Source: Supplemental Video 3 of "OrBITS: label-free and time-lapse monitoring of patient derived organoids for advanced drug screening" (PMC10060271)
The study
The authors develop image-analysis software, based on a convolutional neural network, that outlines patient-derived organoids in brightfield images, and compare it with standard dyes and assays.

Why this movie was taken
It belongs to the comparison of brightfield masking with masking by the nuclear dye Hoechst. It shows one whole well of a 384-well ultra-low attachment plate. The organoids are human line NSCLC_006N, from non-tumour lung tissue of a lung cancer patient (line named in the matching figure), plated as already formed organoids ("full-grown"), in medium with 5% Cultrex. No drug is mentioned for this well; seeding density is not stated. Left: brightfield. Middle: fluorescence, blue = Hoechst (nuclei), green = Cytotox Green (dead cells). Right: analysis mask, red = area detected in brightfield, pink = overlap of brightfield and Hoechst, white = Cytotox Green. 4x objective, 37 °C, 5% CO2, one image every 6 h. No clock or scale bar is visible in the frames supplied; total duration is not stated.

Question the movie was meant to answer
How do the organoids change over time, and how does the brightfield mask compare with the Hoechst signal?

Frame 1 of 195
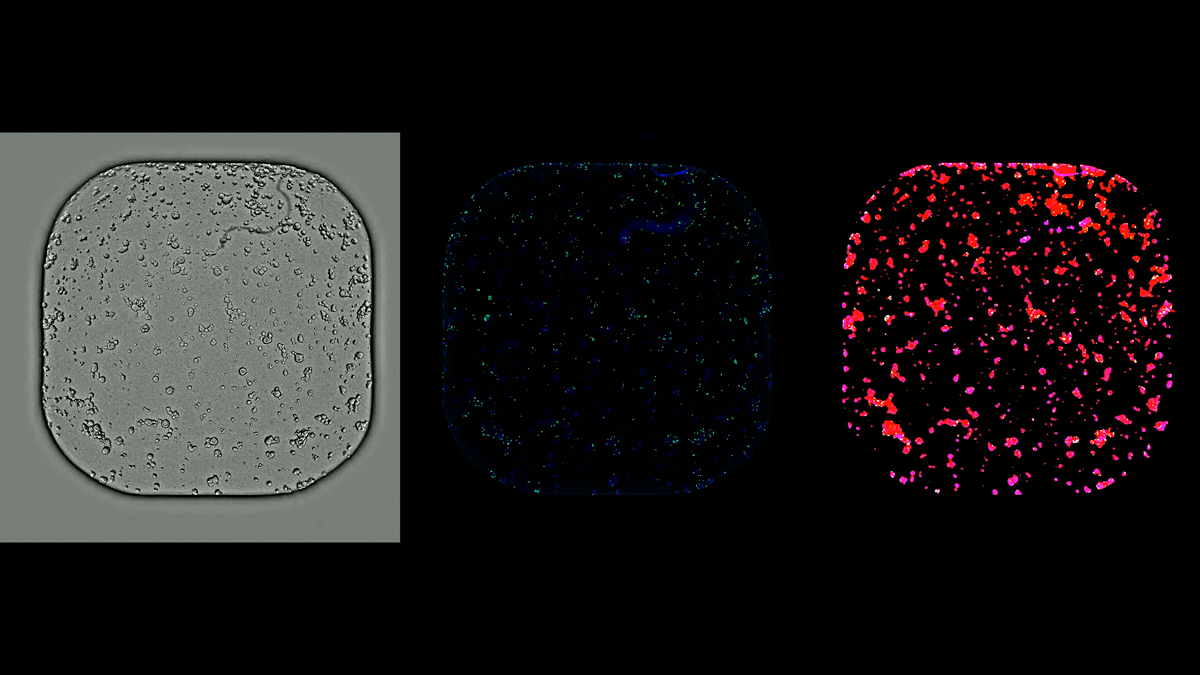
The well holds epithelial organoids grown from non-tumour lung of a lung cancer patient. In other lung cultures, basal-like progenitors sustain such organoids, dividing, adhering through cadherins and often enclosing a lumen. Here the ultra-low attachment surface denies them a substrate, so they depend on each other and on the dilute basement-membrane proteins of 5% Cultrex, which probably support integrin signalling and polarity. The movie asks whether they grow, fuse or die, and whether their brightfield outline matches their DNA. Hoechst enters living and dead cells, whereas Cytotox Green reaches DNA only once the plasma membrane has failed.

At the start the tissue is small and dispersed: roughly 400 bodies, many apparently separate, others lying as loose, ragged heaps of small rounded pieces, especially near the well walls, as if harvesting had broken up the organoids. Cytotox Green marks scattered points on or beside many of them, so some cells are already dead, probably from harvesting and plating, while most organoid area lacks the signal. Hoechst overlaps only about a fifth of the brightfield area and most of the larger heaps lack it, so the dye has probably only begun to enter; missing Hoechst need not mean missing cells. The long curved strand is probably a fluorescing fibre, since its Hoechst-channel signal lacks cellular structure.

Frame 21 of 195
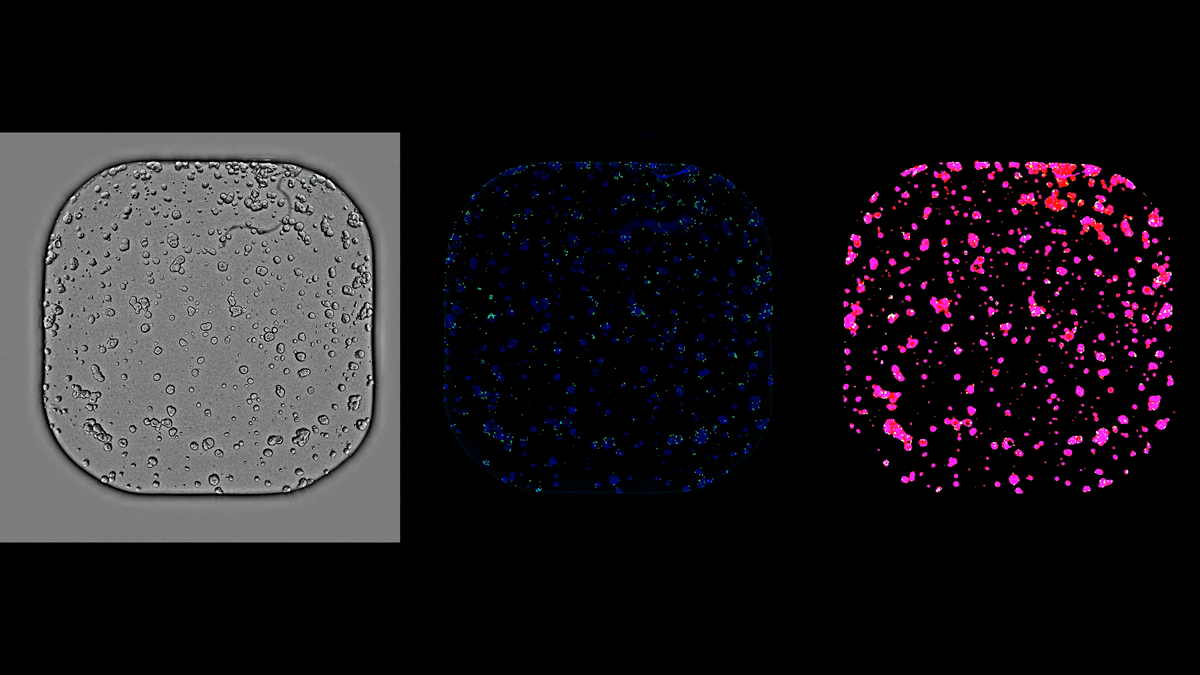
The organoids are taking up Hoechst and, at the same time, pulling their loose pieces together. Over these 24 h the stained share of brightfield area rises from about a fifth to just over half, and Hoechst brightness in large round organoids roughly doubles, quickly at first and then more slowly. Projected area grows only about 7%, so most of the gain in overlap is dye entering living cells and binding their DNA, not a burst of division. It supports my earlier caution that low Hoechst did not mean missing cells. The crowded clusters near the upper wall and strand still lag, perhaps because packed cells slow dye penetration; one body there already shows a stained ring around a dark core, which could be a lumen.

Ragged heaps contract into smooth, lobed bodies, and the number of separate objects falls by about a tenth while isolated organoids stay in place. In other epithelia, cadherin adhesion and actomyosin tension pull touching cells together, and that is probably happening here. In the upper middle of the well, several pieces close into a group around a small gap. Because contraction shrinks the projected area, real tissue gain may exceed 7%. Cytotox Green remains in scattered points without sweeping across whole organoids, so there is no sign of widespread membrane failure. The strand's Hoechst-channel signal fades slightly while that of the organoids rises, fitting a non-cellular fibre.

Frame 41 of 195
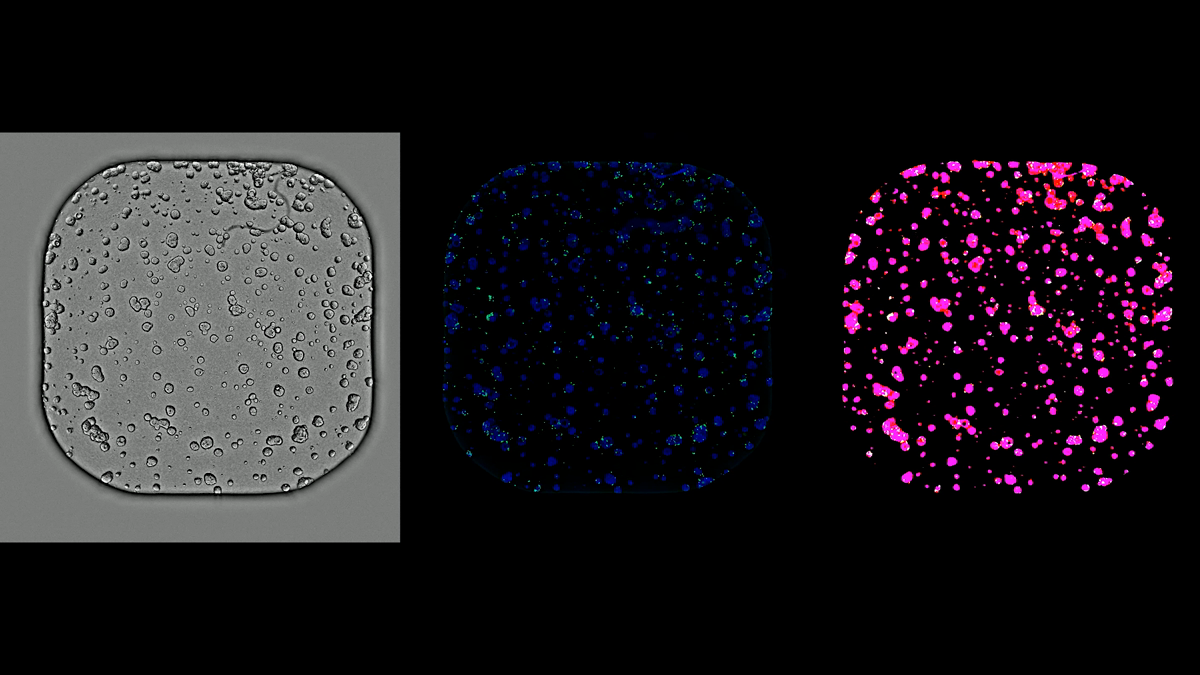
The organoids are now growing as living epithelium while touching pieces fuse. Total brightfield area rises about 12% in 24 h, and single organoids that I can follow gain a median of about 14% with little change of position, so the gain comes from within each one as well as from joining. Cell division is one likely source; ion-driven fluid entry into a lumen, known from other airway organoids, is another, and this magnification cannot separate them. Hoechst brightness per organoid rises only slightly, so dye uptake is near its plateau and the extra stained area now mostly follows extra tissue.

In the upper middle of the well, a group of three lobes closes into one heart-shaped body, trapping two dark centres inside stained rings. Airway organoids kept floating with little matrix fuse in the same way, first forming a shared outer envelope (PMC8097322). Hoechst overlap also advances into the crowded clusters near the upper wall, though their interiors still lag, now compatible with cavities as well as slow penetration. Cytotox Green stays in scattered points whose number hardly changes, so growth is proceeding without widespread membrane failure.

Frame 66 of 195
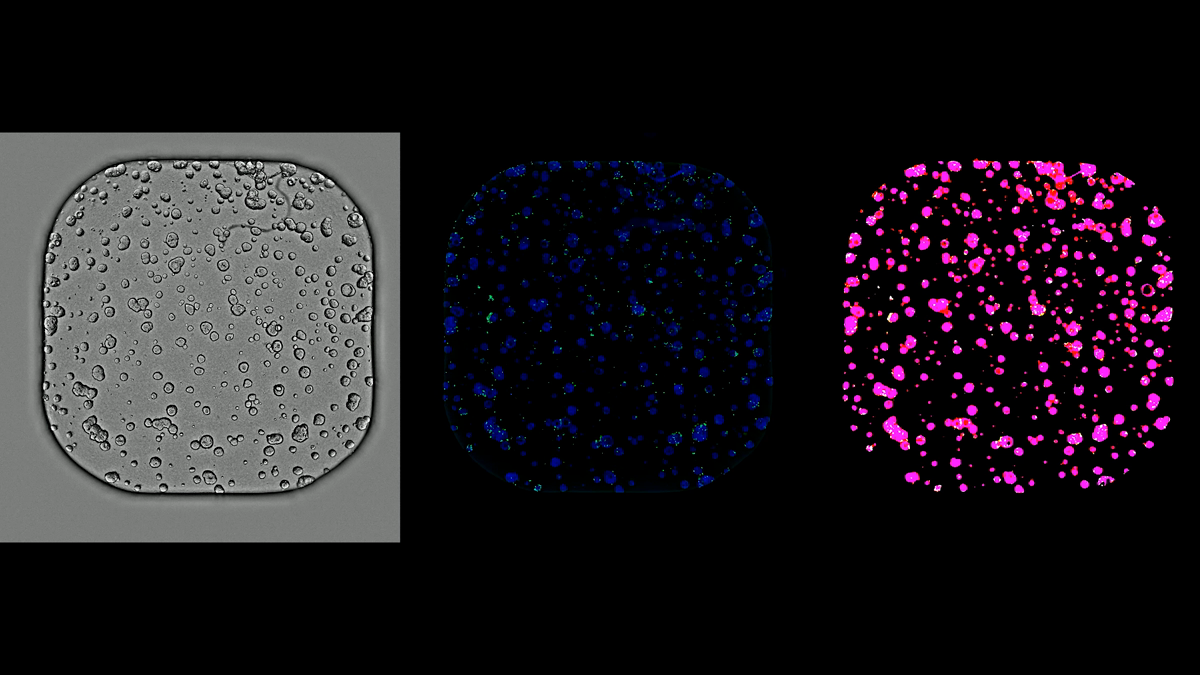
The organoids keep growing: over these 30 h their total brightfield area rises about 11%, and single organoids that I can follow gain a median of about 16% while holding position. Division, fluid entry or both could supply this. Hoechst per organoid changes little, suggesting that dye uptake is close to balance with bleaching or efflux, so wider Hoechst area again reflects more tissue.

Chains and heaps continue to tighten into smoother bodies, probably under actomyosin tension, with fewer lobes than before. The clearest new event is a lumen inflating. An organoid beside the side wall, which already had a dark centre in Hoechst, swells by about half in area within 12 h and becomes a clear, thin-walled ring in brightfield, in Hoechst and in the mask alike. Swelling with a clear centre and no Cytotox Green inside fits fluid being driven into a closed cavity, as in other airway organoids; focus alone would not enlarge this one while its neighbours stay unchanged.

Other small gaps in the mask come and go, so they do not by themselves show lumens opening. Cytotox Green points remain scattered, nearly as many but fewer of them bright, so membrane failure is still confined to a few cells or debris.

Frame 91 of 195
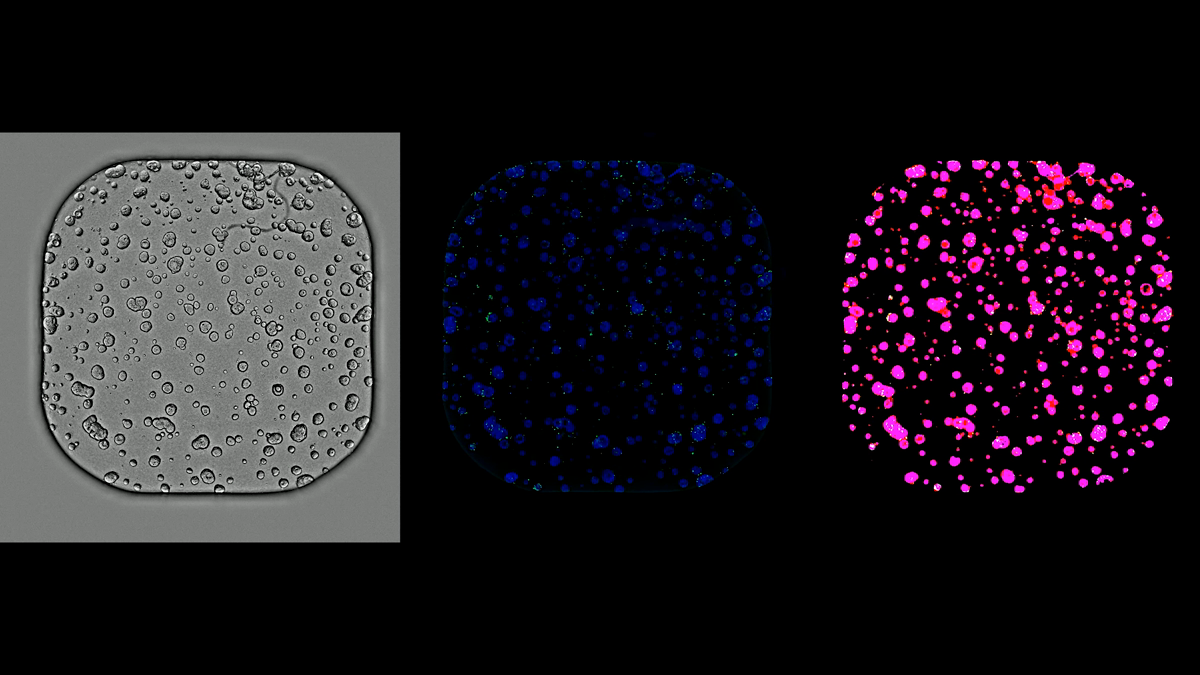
The living epithelium persists and still grows slowly while the visible trace of earlier cell death recedes. Cytotox Green points fall by about half over 30 h, on and between organoids, gradually rather than in one step, while most of the organoids that carried them stay in place. Dead cells are therefore probably losing stainable DNA faster than new ones appear, through nuclease digestion or break-up of debris. In other epithelia, neighbours also engulf dying cells, but that cannot be seen here, and dye fading could contribute. It does not mean that dead cells recovered.

Single organoids gain a median of about 7% in area, roughly half the earlier pace. Fusion continues: three bodies at the end of the strand join into one three-lobed body, and a chain near the lower wall rounds into an oval. Hoechst still misses the interiors of several organoids near the upper wall, and some small bodies too. This persistence weakens my slow-penetration explanation: in the large body there the dark core sits inside a closed stained ring, which fits a lumen. Efflux, too few nuclei or thresholding remain likely for the small bodies. The brightfield outline still captures tissue that Hoechst misses.

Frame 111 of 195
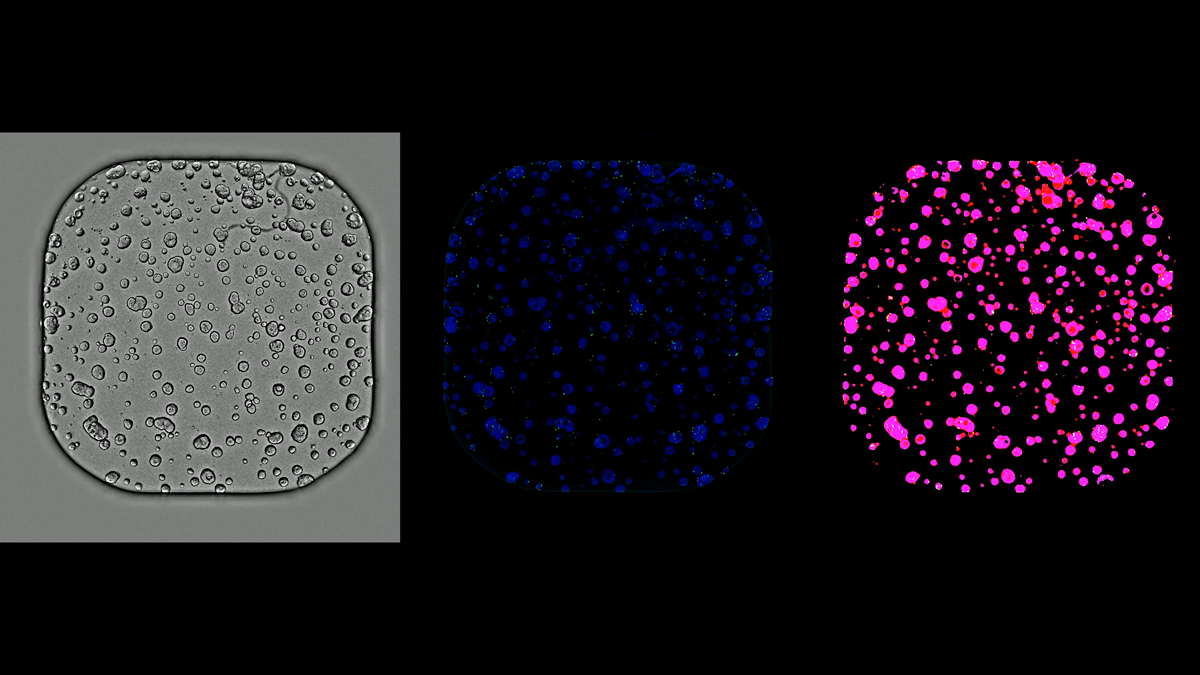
Growth of the organoids is nearly spent: single ones that I can follow gain a median of only about 4% in area over 24 h, so division, if it continues, is slow or matched by cell loss. Touching bodies still coalesce, with the joined group at the strand's end losing its separate lobes and the neighbouring chain blending further. Cytotox Green points fall by about another third and no organoid newly fills with it, so membrane failure stays confined to a few cells and old debris.

What this interval adds is the location of the missing Hoechst. The same few organoids, including a large one in the upper cluster, keep a poorly stained centre inside a stained rim, and several more now begin to show one. That repeatable pattern favours structure, such as a nucleus-poor lumen, over random thresholding; uniform efflux would not spare the rim. Some small bodies lack signal throughout, so efflux or too few nuclei to reach threshold may still apply there. Gaps in the brightfield mask continue to open and close over apparently unchanged organoids, so that mask can miss living tissue too.

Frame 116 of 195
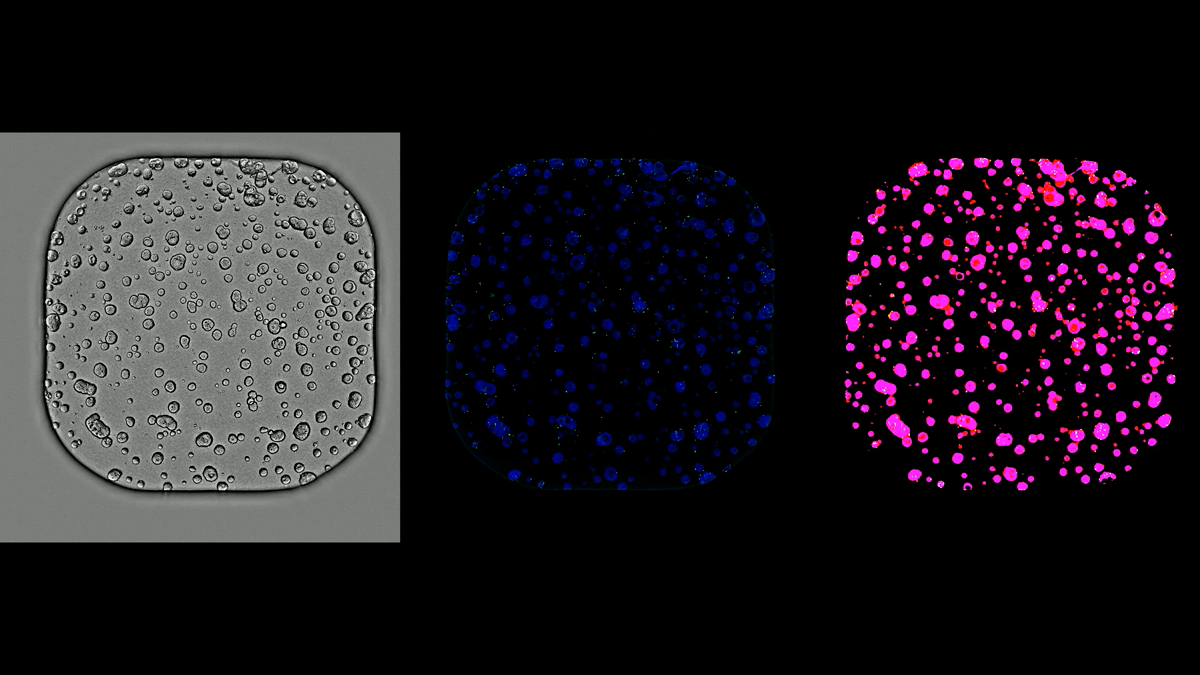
In this single 6 h step the organoids show no growth, fusion or loss that stands out from measurement noise. Neighbours keep their relative positions, so the shift of the whole well is not migration. The long curved strand vanishes from brightfield and from the Hoechst channel together, while the organoids that lay along it stay put. A piece of tissue would not leave so cleanly; this fits a loose fibre lying in the medium, probably displaced when the plate was moved or the medium disturbed, and it removes a false Hoechst signal. The second, straight strand near the upper wall remains. Cytotox Green stays in sparse points, and no organoid newly fills with it, so membrane failure is still local.

In at least two small organoids, a gap in the brightfield mask has closed, and the restored centre lacks Hoechst overlap while the rim has it. Where the centre is unstained and also hard to detect in brightfield, a fluid-filled lumen under a thin, nucleus-poor wall is a plausible cause, though a focus change could also alter these outlines. Other gaps persist or appear, and one in a chain of touching organoids has closed over Hoechst-positive tissue, so a gap alone does not identify a lumen.

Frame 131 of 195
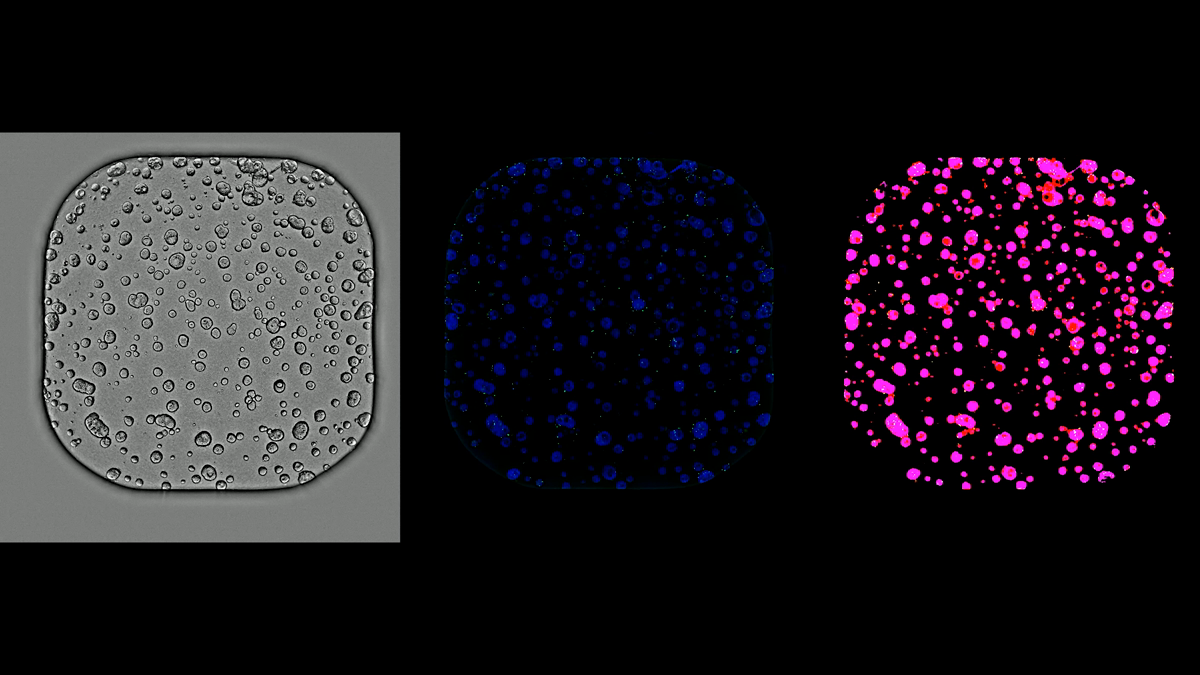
Some organoids are becoming hollow while most of the epithelium holds its size. Single organoids gain only about 1 to 2% in area over these 18 h, and Cytotox Green stays in sparse points without filling any organoid, so any division is slow or offset by cell loss. Among about 70 large, round organoids, those with a clearly darker Hoechst centre roughly double, from 6 to 13.

One modest organoid in the right half of the well shows the process well. Its centre loses Hoechst relative to the rim, its mask opens a small gap, and its area grows by about a fifth while filled neighbours hardly change. Enlargement together with a nucleus-poor centre fits fluid collecting in a lumen; falling Hoechst through efflux or bleaching would not make it larger, and Hoechst in other organoids stays steady.

Beside the large hollow organoid in the upper cluster, a second body changes within 6 h from an irregular lobe to a rounded, clear balloon and remains one. The mask flickers between ring and filled body there, but the brightfield shape persists, so I read it as a second lumen inflating, with overlap in this crowded place leaving some doubt.

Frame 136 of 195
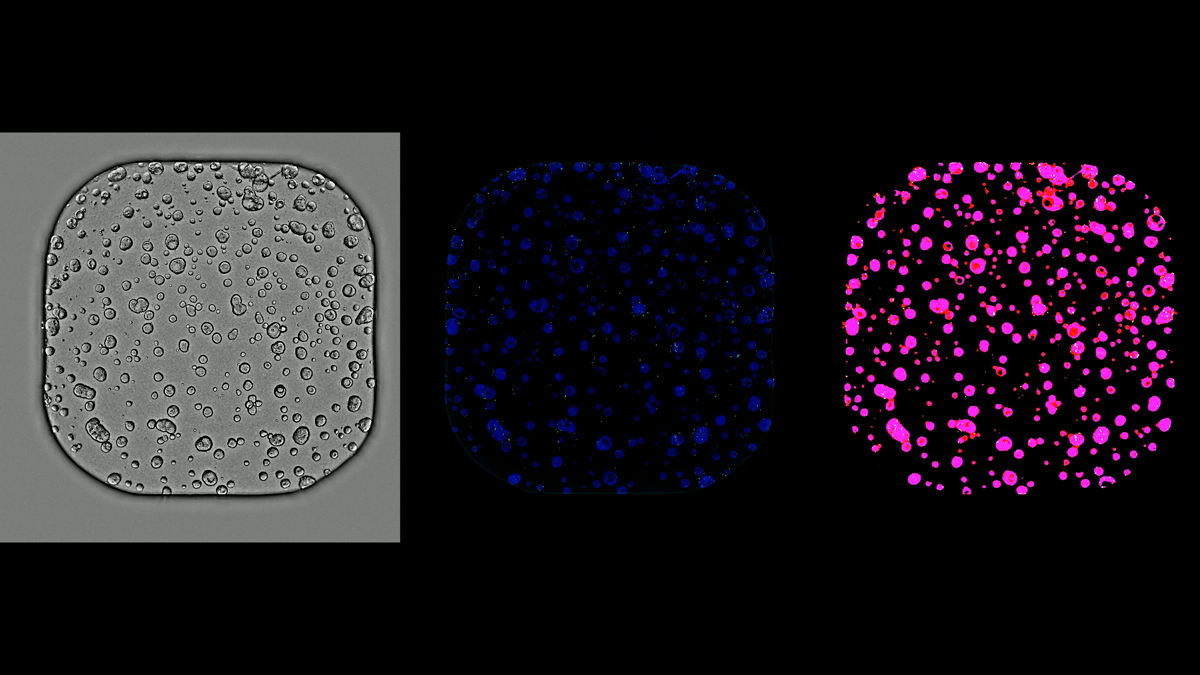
The organoids remain in near steady state: they hold their places and outer sizes, touching neighbours stay lobed, and Cytotox Green marks only sparse points, so maintenance still outweighs death. The whole well shifts slightly together, which is not migration.

The informative change is again in the centres. Several small organoids whose middles lacked Hoechst overlap but were filled in the brightfield mask now have a gap there, inside a rim that mostly keeps its signal. Poor detection by two independent signals at the same place fits a nucleus-poor, translucent centre, probably a fluid-filled lumen under a thin wall. No swelling accompanies the gaps, so they need not mean that lumens have just opened or filled; a small focus change could tip such centres below detection.

Other organoids with unstained centres stay filled in the mask, and a gap also notches a Hoechst-positive body near the upper wall, so neither readout identifies a lumen alone.

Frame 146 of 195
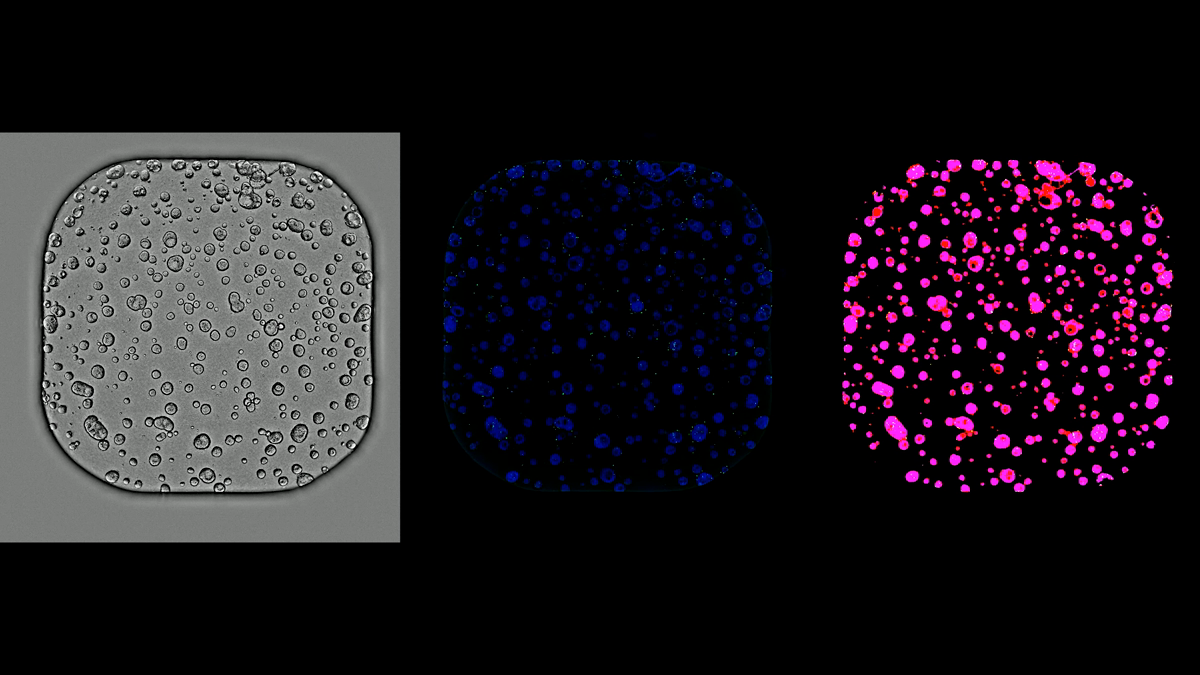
Most organoids hold their size over these 12 h, but several hollow ones enlarge. In the upper cluster, the cavity of the large organoid widens and its whole outline swells in brightfield, leaving nuclei crowded to one side and a thin wall on the other. An organoid in the lower part of the well gains about a fifth in area as its Hoechst centre darkens, and the lower member of a pair in the upper middle gains a few per cent. Cytotox Green stays in sparse points and does not fill these cavities. Lumens filling with fluid under a stretching, thinning wall explain this best; in nasal airway organoids, lumen size follows CFTR-dependent fluid transport (PMC7349680), though nothing here reports the transporter.

The mask gaps are a poorer guide. At least two small organoids that had gaps have filled in again although their middles still lack Hoechst overlap, so a gap closing does not mean that a lumen emptied. The unstained middle inside a Hoechst-positive rim is the steadier sign, and where outer size grows with it, the case for a lumen is stronger than my earlier caution allowed.

